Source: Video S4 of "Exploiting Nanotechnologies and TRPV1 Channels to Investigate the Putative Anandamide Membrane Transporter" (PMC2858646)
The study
The authors ask how the lipid anandamide enters cells. They use HEK-293 cells overexpressing human TRPV1, a calcium channel that anandamide opens from inside the cell, and give anandamide either free or packed in polymer (PCL) nanoparticles about 80 nm wide, with or without uptake inhibitors.

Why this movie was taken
It is the nanoparticle anandamide (1 µM) plus OMDM-1 (5 µM, an anandamide uptake inhibitor) condition, in medium without serum. Living, unlabelled cells were filmed by transmission digital holographic phase microscopy (532 nm laser, about 24°C). Colours are false colours for optical phase, which depends on both thickness and refractive index; the order appears to run from black (low) through purple, blue, green, yellow and orange to pink-white (high), but no colour key is given. Single panel; the printed clock runs from 0 to 334 s over 122 frames. Time 0 is described as before drug addition; the exact moment of addition is not marked. No scale bar.

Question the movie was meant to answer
Does the cell's surface shape change under this treatment, and if so, when and how?

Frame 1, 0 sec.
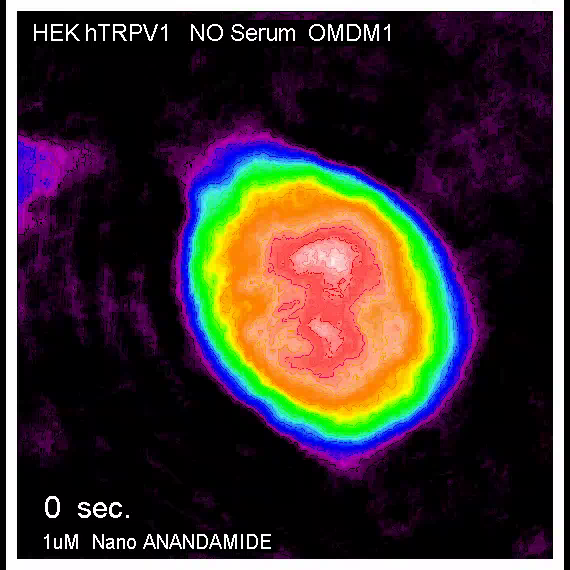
A single living HEK-293 cell fills the field, with the edge of a neighbour nearby. It has been made to overexpress human TRPV1, a cation channel that anandamide opens from the cytoplasmic side of the membrane. The lipid must therefore get into or across the membrane before the channel opens and calcium and sodium flow in. In other cells, a large calcium load can reorganise cortical actin, loosen the membrane from the cortex and disturb volume, so surface shape is an indirect readout of TRPV1 activation. OMDM-1 inhibits uptake of free anandamide. The test is whether anandamide carried in nanoparticles, which may enter by another route such as endocytosis, still reaches the channel. Without serum, there is little albumin to bind the lipid.

At time 0, described as before drug addition, the cell appears intact and at rest. Its margin is a smooth oval without blebs, with slight tapers at two ends that are probably remaining adhesions. Optical phase climbs steeply from the rim to a broad plateau, as expected of a compact, domed cell that is only modestly spread. The two-lobed central peak probably reflects the nuclear region, perhaps with dense nucleoli, but phase cannot separate greater height from denser contents. This is the baseline for judging later changes.

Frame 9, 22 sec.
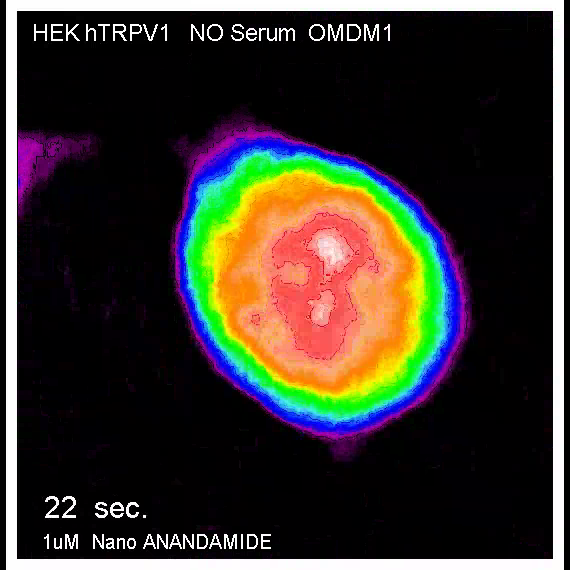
The cell keeps an intact, bleb-free surface through the first 22 s, so there is no sign yet of the membrane loosening that a large TRPV1-driven calcium load might cause. The margin at the lower taper draws in slightly, leaving a faint stub beyond a rounder edge. This may be a retraction fibre still held by an adhesion as the cortex tightens. The outline also shifts a little as a whole, and the baseline phase falls between 2 and 7 s in the background and the neighbour, so thin rims are under-reported and the apparent shrinkage is uncertain.

Inside, the central peaks keep reshaping: the lower one moves closer to the upper, and a small low-phase pocket appears beside them by 19 s. Ordinary movement of organelles or the nucleus, or subtle changes in surface height, could do this. A shallow dent in the phase contours along one flank at 11–13 s largely smooths out again. None of this clearly shows a drug response, since the time of addition is unmarked.

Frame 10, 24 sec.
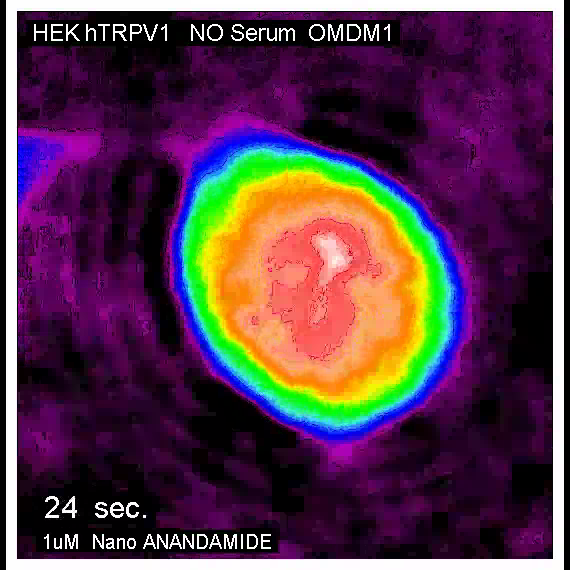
The cell holds its shape over these 2 s. Its domed body stays smooth and bleb-free, so there is still no sign of the cortical disruption or swelling that strong TRPV1 calcium entry might cause. The phase baseline jumps up across the empty medium and the neighbour at once, too widely and too fast to be cell growth or spreading. Mixing of added solution could disturb the baseline, but so could the hologram reconstruction, so this does not date drug addition.

The higher baseline makes the thin margins easier to see: the cell keeps a low skirt at its upper taper, pointing toward the neighbour, and a short process at its lower taper. The earlier suggestion that the lower margin retracted is therefore weaker, because falling baseline phase may have hidden thin cytoplasm there.

Inside, the upper peak stretches toward the fading lower one, continuing the earlier small rearrangements, probably organelle or nuclear movement or slight changes in height.

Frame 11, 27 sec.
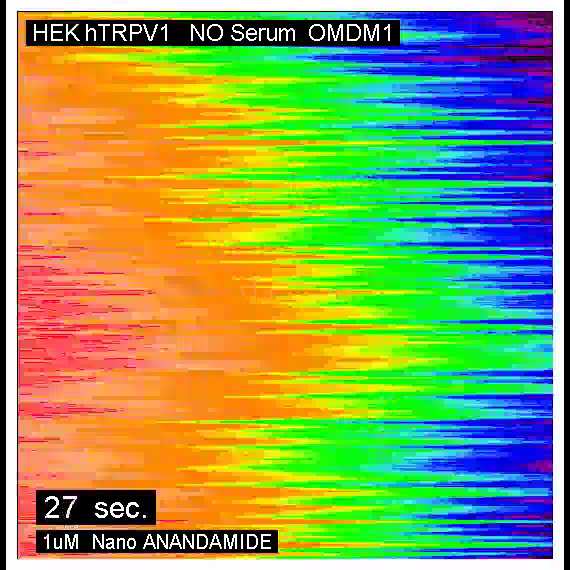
The cell's state cannot be read at this moment: neither it nor its neighbour can be made out, and streaked phase runs across the whole field, including what was empty medium. A living cell that was smooth and intact 3 s earlier would not spread over or vanish from the field this way, and even rapid lysis would leave local debris and a recognisable neighbour. The hologram's phase reconstruction has failed, so these values say nothing about cell height, swelling or TRPV1 activity.

The probable cause is the addition of the nanoparticle solution, since pipetting stirs the liquid and disturbs its surface in the light path. The study's own free-anandamide movie supports this: the same whole-field failure appears there once, at 20 s, and the printed drug label is first seen complete in the next frame. Here the label is present from the start, so a knock to the stage is not excluded. If this is the addition, the baseline jump at 24 s may have been its first sign, and the cell's exposure to anandamide begins about now. The bleb-free shape at 24 s is then the last usable pre-drug reference for when the cell reappears.

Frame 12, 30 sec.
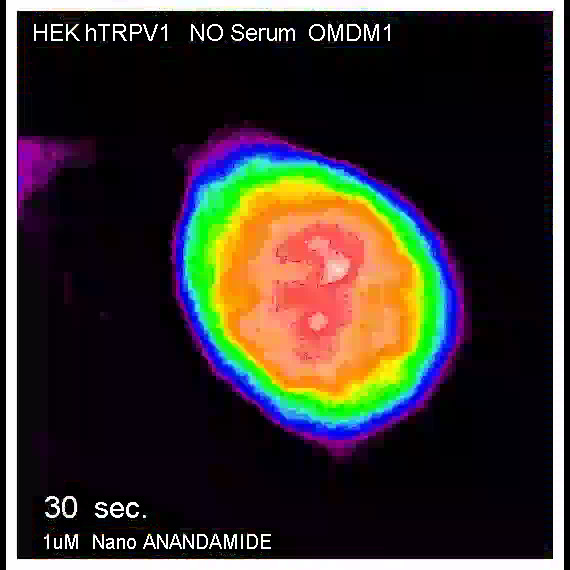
The cell has come through intact: 3 s after the phase reading failed, it is again a smooth, bleb-free oval with a steep rim, a broad domed plateau and low tapers at both ends. The neighbour is back in its place too. This supports the view that the 27 s frame was an optical failure, not lysis or sudden swelling, and the remaining tapers suggest that the adhesions held.

If the nanoparticles went in at about 27 s, the lack of a response is unsurprising, because they would have had only 3 s to reach the cell, release anandamide and let it get to TRPV1 from inside. Even in the study's movie of nanoparticle anandamide without OMDM-1, a clear bulge appears only by about 33 s on its clock, with the addition time unmarked. An effect of OMDM-1 therefore cannot be judged yet.

In the centre, the lower peak that was fading at 24 s is distinct again and joined to the upper one by a high-phase bridge, with a lower-phase notch to one side. This probably continues the earlier organelle or nuclear rearrangement, although a baseline shift could also redraw these peaks.

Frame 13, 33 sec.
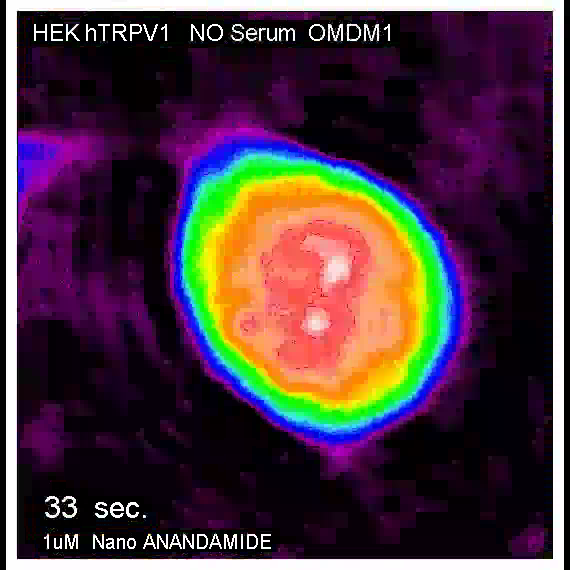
The cell is probably holding its shape and volume: its steep rim stays in place, smooth and free of blebs, while the phase rises in the cell, its neighbour and the empty medium together. Swelling through TRPV1-driven ion and water entry should widen or dome this cell without raising the medium, so the apparent gain in height is mostly a baseline shift. Patchy phase in the medium could come from liquid still settling after an addition, but baseline jumps recur, so the one at 24 s is weak evidence for timing it.

The higher baseline again shows the low skirt facing the neighbour and the short lower process where they were at 24 s, so these attachments probably persist.

The central high-phase area broadens and fills much of the notch seen at 30 s, which suggests the notch was partly a baseline effect. A small separate peak on the lower flank could be an organelle or a slight surface rise, but needs to persist to count.

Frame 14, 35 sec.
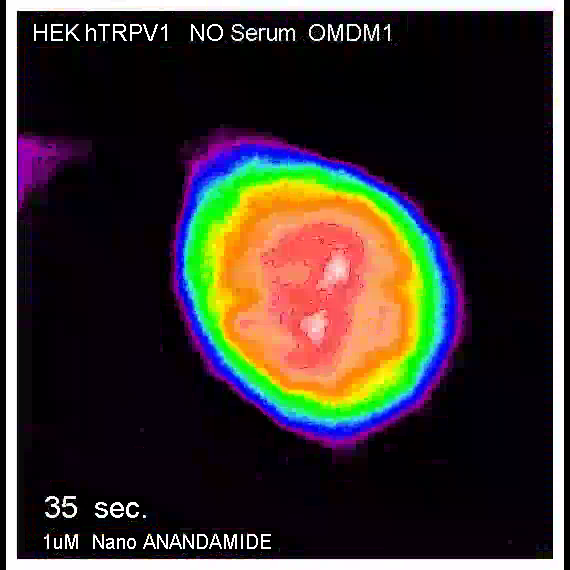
The cell keeps its shape and probably its volume: the steep rim stays where it was, smooth and without blebs, while phase falls in the cell, the neighbour and the medium together. The apparent gain at 33 s therefore reversed within 2 s, too fast and too widespread for water leaving a swollen cell, which supports the baseline explanation. The thinning of the skirt and lower process is likewise no evidence of retraction.

Inside, the two central peaks stay in place, and a lower-phase pocket shows again beside the upper one as the baseline drops. The small flank peak is reduced to a faint spot at the same site, so it may be a real organelle or slight rise sitting near a contour threshold.

The plateau's contour now dips inward on both flanks. This could be a shallow surface dent or lower-density cytoplasm, but a similar dent at 11–13 s smoothed out, so it is not yet a response to anandamide.

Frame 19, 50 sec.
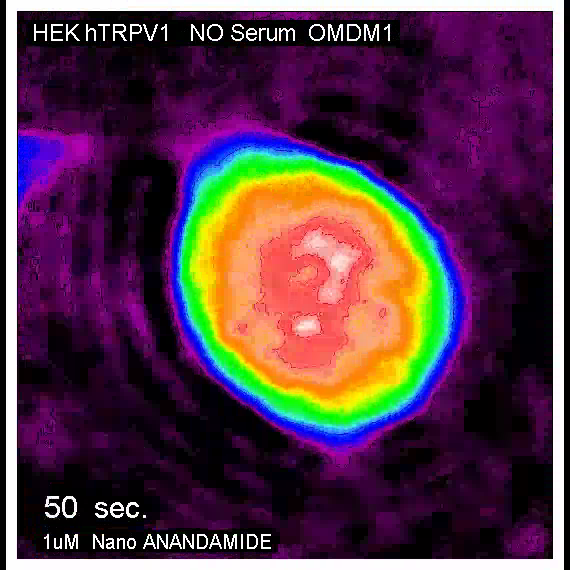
The cell still shows no surface response: after 15 s more, its rim is smooth, bleb-free and essentially in place, about 23 s after the possible addition at 27 s. Phase rises from about 41 s in the cell, neighbour and medium together, so the broader plateau and more visible tapers do not show swelling or spreading. This is no evidence that OMDM-1 is blocking the response, since particle uptake and anandamide release may need longer.

Inside, a small peak appears between the two main ones by 39 s, before the clear baseline rise, and by 50 s it joins the upper peak in an arc around the low-phase pocket. This is probably continuing movement of organelles or dense nuclear material, though the rise exaggerates its extent.

The dent on the neighbour-facing flank smooths out, but the opposite one persists despite the rise, making a real local dip or less dense cytoplasm more likely there. The recurring flank spots may be stable organelles.

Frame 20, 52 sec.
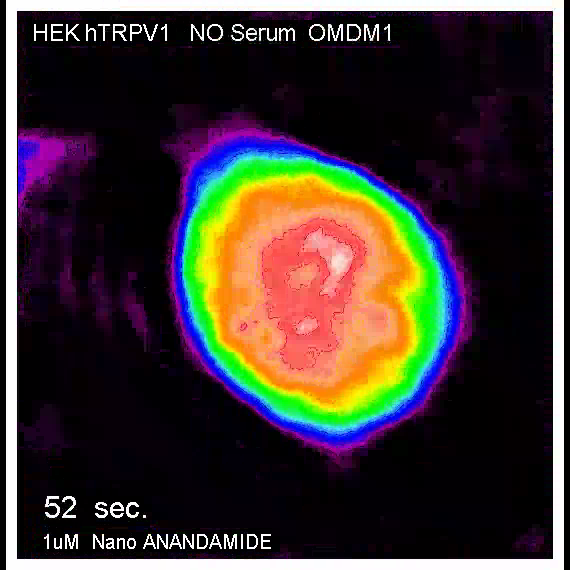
The cell still holds its surface: the outer rim is smooth, bleb-free and in place about 25 s after the possible addition. Phase falls in the medium, the neighbour and the cell within 2 s, so the smaller plateau and central peaks are not evidence of water loss. The skirt facing the neighbour and the short lower process stay visible against the now darker medium, which strengthens the case that they are real thin cytoplasm, probably still attached.

The dip on the flank away from the neighbour is now a sharper notch in the inner contours, while the rim beside it stays smooth. The lower baseline exaggerates its depth, but its persistence through both rise and fall favours a local hollow in the dome or a less dense patch of cytoplasm. Nothing ties it to TRPV1 or calcium yet.

The central arc persists around its low-phase pocket, so that arrangement is probably real. Of the flank spots, the neighbour-side one remains and the opposite one fades, which weakens its reading as a stable organelle.

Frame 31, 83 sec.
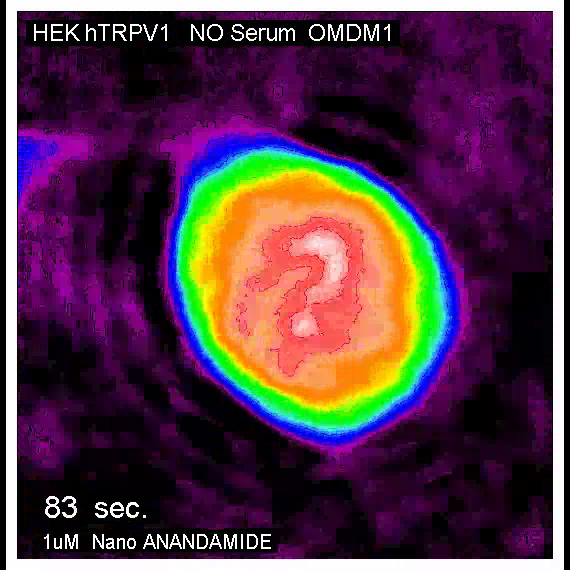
The cell's outer surface stays quiet to 83 s, about 56 s after the possible addition: its rim remains smooth, bleb-free and almost in place, with the skirt facing the neighbour still present. The late phase rise also spans the medium and neighbour, so it is not evidence of swelling or spreading.

The clearest change is on the flank away from the neighbour. The notch stays distinct to 66 s, weakens by 72 s and is nearly gone by 77 s, while the medium is still dark, so a baseline rise does not easily explain its loss. The cell has probably relaxed a shallow hollow in its dome, or denser cytoplasm has moved in. This reversal argues against lasting TRPV1-driven damage there.

Inside, the pocket's surrounding arc opens toward the neighbour side by 66 s, and the lower peak strengthens, leaving a hook-shaped high-phase region at 83 s. Organelles or dense nuclear material are probably still rearranging, as they did from the start, so this cannot be attributed to anandamide or to OMDM-1.

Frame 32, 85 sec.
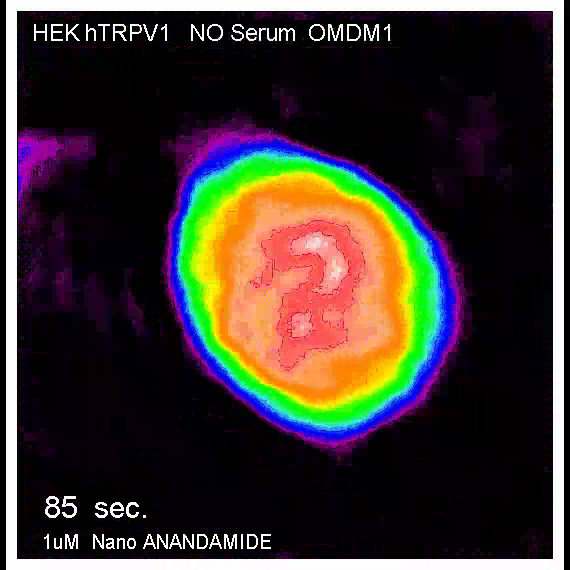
The cell is holding its shape: its rim stays smooth, bleb-free and in place, about 58 s after the possible addition. Phase drops within 2 s in the medium, the neighbour and the cell's thin margins together, so the fainter skirt and slightly smaller plateau are not evidence of retraction or water loss. The skirt and short lower process remain faintly visible, so these thin attachments are probably intact.

The lower baseline tests two earlier readings. On the flank away from the neighbour, no sharp notch returns even though a falling baseline should exaggerate one, which supports a real filling-in of that hollow or less dense patch. Inside, the hook-shaped high-phase region keeps its form while its highest parts shrink and its outlying arm toward the neighbour fades, so the hook is probably a real arrangement of organelles or dense nuclear material, but that arm was partly a baseline effect. Nothing here shows a TRPV1 response or an effect of OMDM-1.

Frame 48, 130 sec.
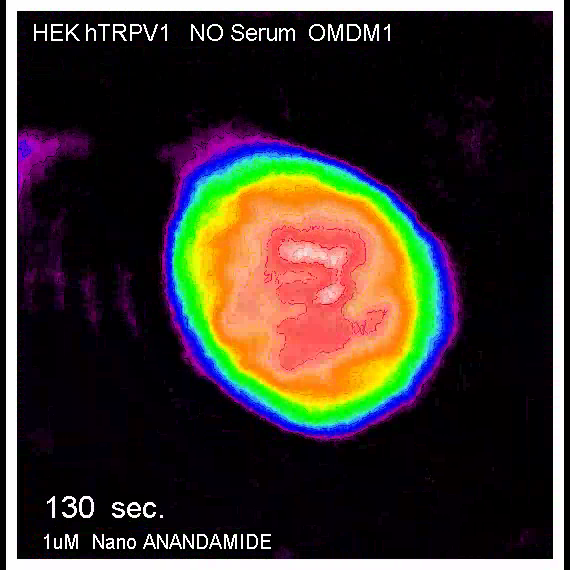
The cell still shows no surface response to 130 s, about 103 s after the possible addition: its rim stays smooth and bleb-free, with only slight shifts in outline. Effective OMDM-1 block, too little anandamide released so far, or TRPV1 activation that does not alter shape would all look like this.

The two thin attachments now differ. The skirt facing the neighbour remains as extended as before, while the short lower process is no longer visible although the medium is about as dark as at 85 s. The cell may have drawn in or thinned that process, but a small tilt in the phase baseline could also hide it, so calling both attachments intact was too confident.

Inside, the upper peak splits by 94 s into two parts that keep changing shape, and the lower peak is lost by 107 s even as the baseline rises. That favours real movement of organelles or dense nuclear material, or a local drop in height. The flank spots come and go, so they remain weak evidence for stable organelles.

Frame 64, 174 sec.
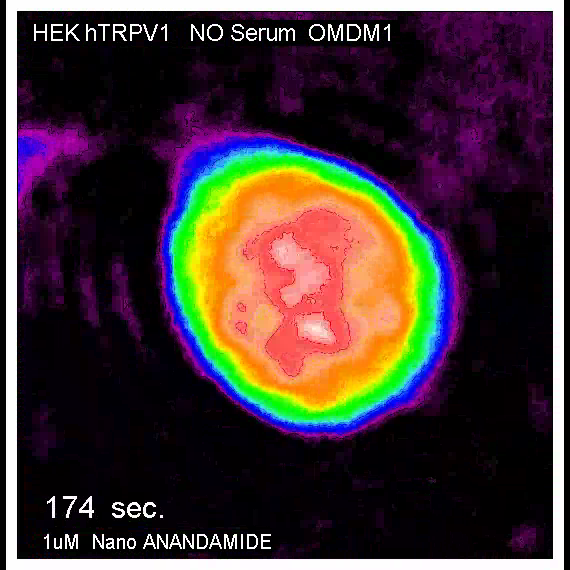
The cell still shows no blebbing or overall swelling about 147 s after the possible addition: its outer rim stays smooth and nearly in place. OMDM-1 block, slow anandamide release or TRPV1 activation without a shape change all remain possible.

On the flank away from the neighbour, the inner contours dip inward again by 144 s, most sharply at 152 s, then largely smooth out by 166 s while the rim holds. The earlier filling-in was therefore not permanent. A reversible local hollow or passing low-density cytoplasm fits better than progressive damage. The skirt facing the neighbour keeps its reach and its phase once the cell's slow drift toward the neighbour is allowed for, so that attachment is probably unchanged. The short lower process does not return.

Inside, the lower peak reappears weakly at 139 s, nearly fades, and is strong from 161 s, so its loss at 107 s was temporary. This probably continues the organelle or nuclear rearrangement under way before the possible addition.

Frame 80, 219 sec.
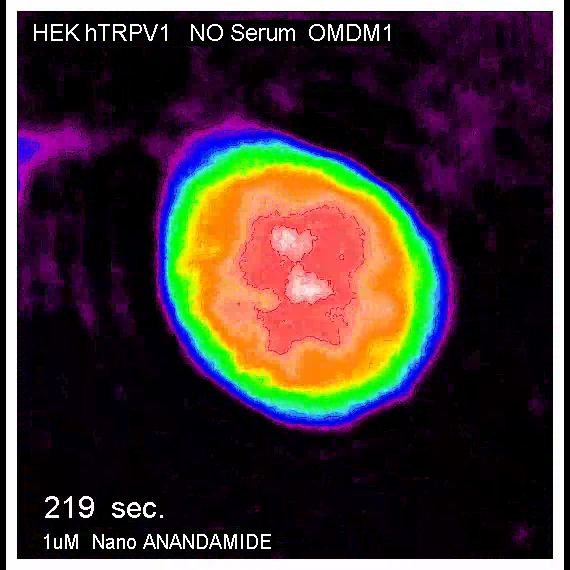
The cell still keeps its surface intact about 192 s after the possible addition: its rim is smooth and bleb-free. Its outline continues to move slightly toward the neighbour without losing area, more like a slow drift or tilt than swelling or contraction. If anandamide has reached TRPV1, it has not caused a large change in shape; OMDM-1 block cannot be told from slow release or a silent response.

The skirt facing the neighbour stays attached and keeps about the same phase relative to the moving cell body, so there is no sign of cytoplasm collecting there. On the opposite flank, the inner contours dip again around 196 s and partly recover by 219 s, while a shallow dent forms on the neighbour-facing flank. Both leave the rim undisturbed, so transient hollows or shifting cytoplasm remain likely.

Inside, the lower peak dwindles from 183 s, breaks up by 205 s and is gone at 219 s, while a middle peak strengthens by 189 s and persists. Dense contents are probably redistributing, although local height could also change, and similar shifts preceded the possible addition.

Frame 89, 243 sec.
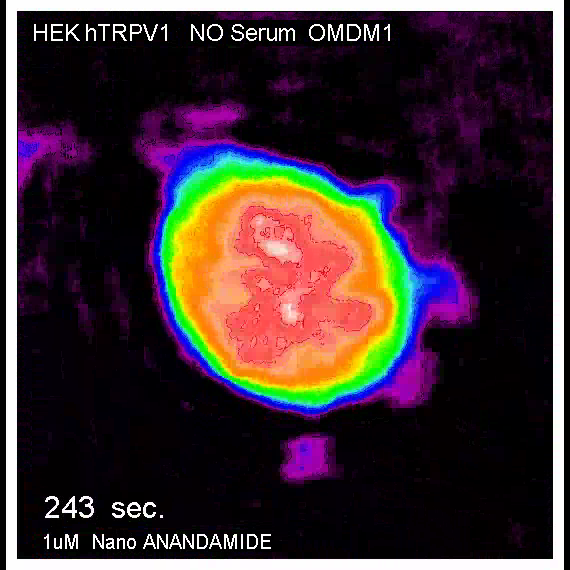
The cell abruptly draws in and loses its smooth surface, the first clear shape response in this movie. Contraction comes first: from about 233 s the margin away from the neighbour recedes, and the body's footprint is about 4% smaller at 235 s than at 227 s. A small point stands out on that flank at 239 s. By 243 s the footprint has fallen 14%, and the point has become a broad lobe reaching about 7% of a cell diameter beyond the 227 s margin.

This lobe is probably a bleb, in which membrane lifts off the cortex and cytoplasm is pushed in. The second bulge, on the shoulder toward the skirt, lies within the former margin at 243 s, so the retreating body may have left it behind at an attachment. The isolated patch beyond the lower end lies near where the short lower process ended early on, and may be the swollen tip of a thin retraction fibre; a shed vesicle is also possible. The upper high-phase area grows slightly although the medium is no brighter, which fits contraction heaping up the centre.

The point appears about 212 s after the possible addition. Nanoparticle-delivered anandamide may have reached TRPV1 late, despite OMDM-1, with calcium driving cortical contraction and weakening. Without OMDM-1, the study's nanoparticle movie shows a bulge by about 33 s, so a delay by the inhibitor is plausible. Calcium is not measured, and stress could also cause this.

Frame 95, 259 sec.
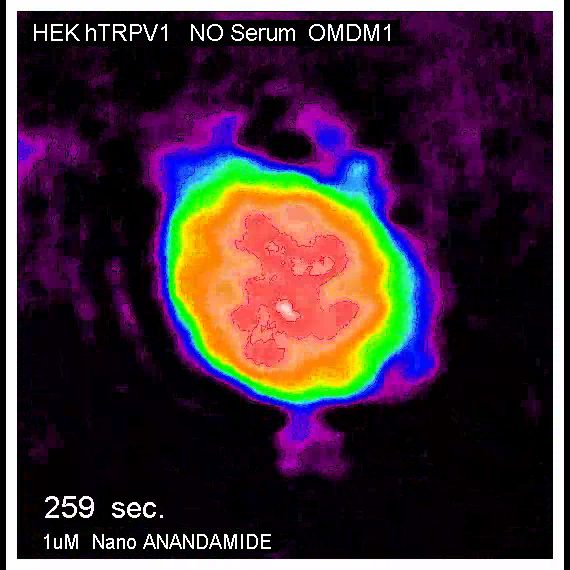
The cell's bulges are spreading around its margin while its body holds the smaller footprint reached at 243 s. The patch beyond the lower end gains a visible neck to the body by 248 s, so it is a process still attached to the cell. The shoulder bulge lengthens and gains phase by 250 s and now extends past the former margin, apparently joining a small outlying patch seen at 248 s, and another lobe appears beside it by 256 s and persists. The skirt facing the neighbour also thickens and sends out a lobe of its own by 254 s, leaving a gap between it and the shoulder outgrowths. Membrane is probably detaching from a weakened cortex at several sites, including where the cell was thin and attached.

The first broad lobe instead loses reach and merges with its neighbour into a thicker flank band. Cortex may be reforming beneath it, as in retracting blebs of other cells, or its cytoplasm may be spreading sideways.

The upper central peak fades by 254 s although the medium brightens somewhat, consistent with cytoplasm moving into the bulges. Such multi-site activity fits lasting TRPV1-driven calcium entry despite OMDM-1, but calcium remains unmeasured and general stress could do the same.

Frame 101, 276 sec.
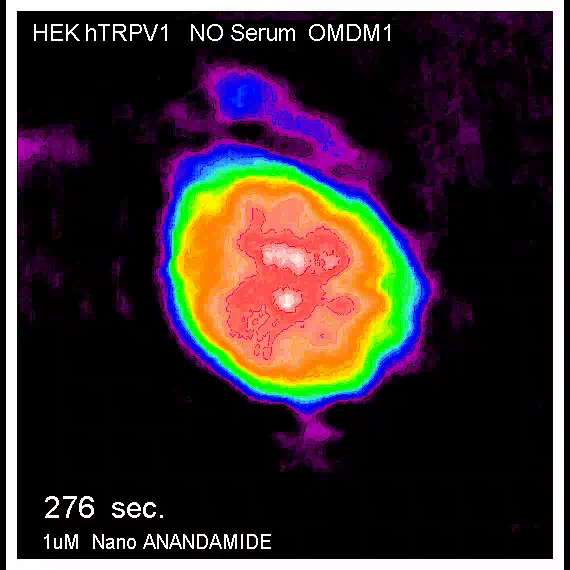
The cell is changing from spread to redistribution: most bulges shrink while its outgrowths beside the skirt join into one long protrusion. The outlying shoulder patch extends toward the skirt from 262 s and meets the skirt's own outgrowth at about 265 s, closing an arch over a low-phase gap. The skirt limb then thins, the shoulder base drains, and a rounded bulb fills at the far end by 273–276 s, reaching about a quarter of the cell's earlier diameter beyond its 227 s margin. The protrusion's total phase stays fairly steady while its centre of mass moves to the tip, so cytoplasm is probably flowing along a membrane-bound tube, although a swinging protrusion could look similar.

The cell also loses its skirt toward the neighbour by 276 s, and the neighbour's facing edge fades from about 260 s. Both cells may be withdrawing, though a tilt in the phase baseline could dim thin margins.

The flank lobe draws in by 267 s, leaving a blunt point, and the lower-end process thins. In other cells blebs grow for 10–30 s, then a new actin cortex pulls them back over 1–2 min (PMC4632591); this lobe goes somewhat faster. The central peaks strengthen from 270 s despite a darker medium, consistent with contents returning or the body rounding up. A cortex still able to contract argues against simple lysis; TRPV1 as the driver is unproven.

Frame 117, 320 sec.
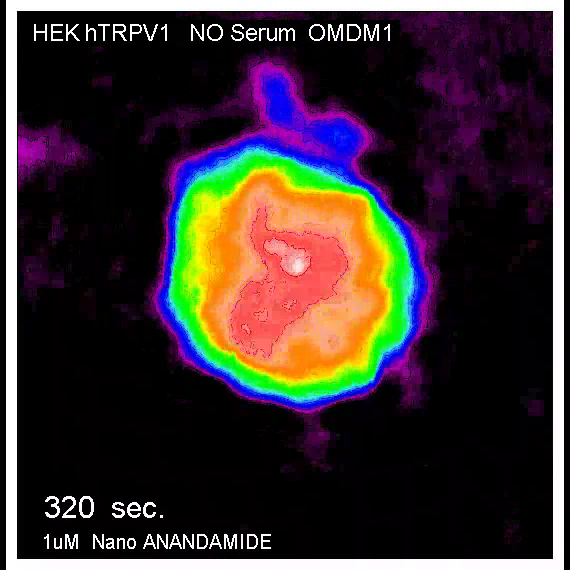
The cell is pulling back and reshaping its remaining protrusion, with no new burst of blebs. Between 276 and 289 s the far bulb's phase shifts toward the shoulder, and a small second bulb appears on the other limb; from about 287 s both limbs appear to meet the body around a gap. By 298 s the shoulder leg is distinct; the structure then settles against the margin, and by 320 s its gap has nearly closed, leaving two lobes on a shared base. Cytoplasm has probably flowed back as cortical actomyosin contracts, although a flexible protrusion swinging in depth could look similar. The firm connection argues against imminent vesicle shedding.

The body's footprint bottoms out between about 290 and 306 s, roughly 20% below its 227 s value, then begins to widen, regaining a few per cent by 320 s. The body is also becoming rounder. Contraction is probably easing, with some respreading or return of cytoplasm.

The opposite flank's blunt point flattens, while the rim becomes more angular, suggesting uneven cortical tension. From about 293 s a thin, faint process extends from that flank toward the lower end and persists. The lower central peak shrinks away, and the plateau recedes on the neighbour-facing side, so contents or local height are probably still changing. A compact body about 293 s after the possible addition argues against lysis, but not against continued TRPV1 calcium entry.

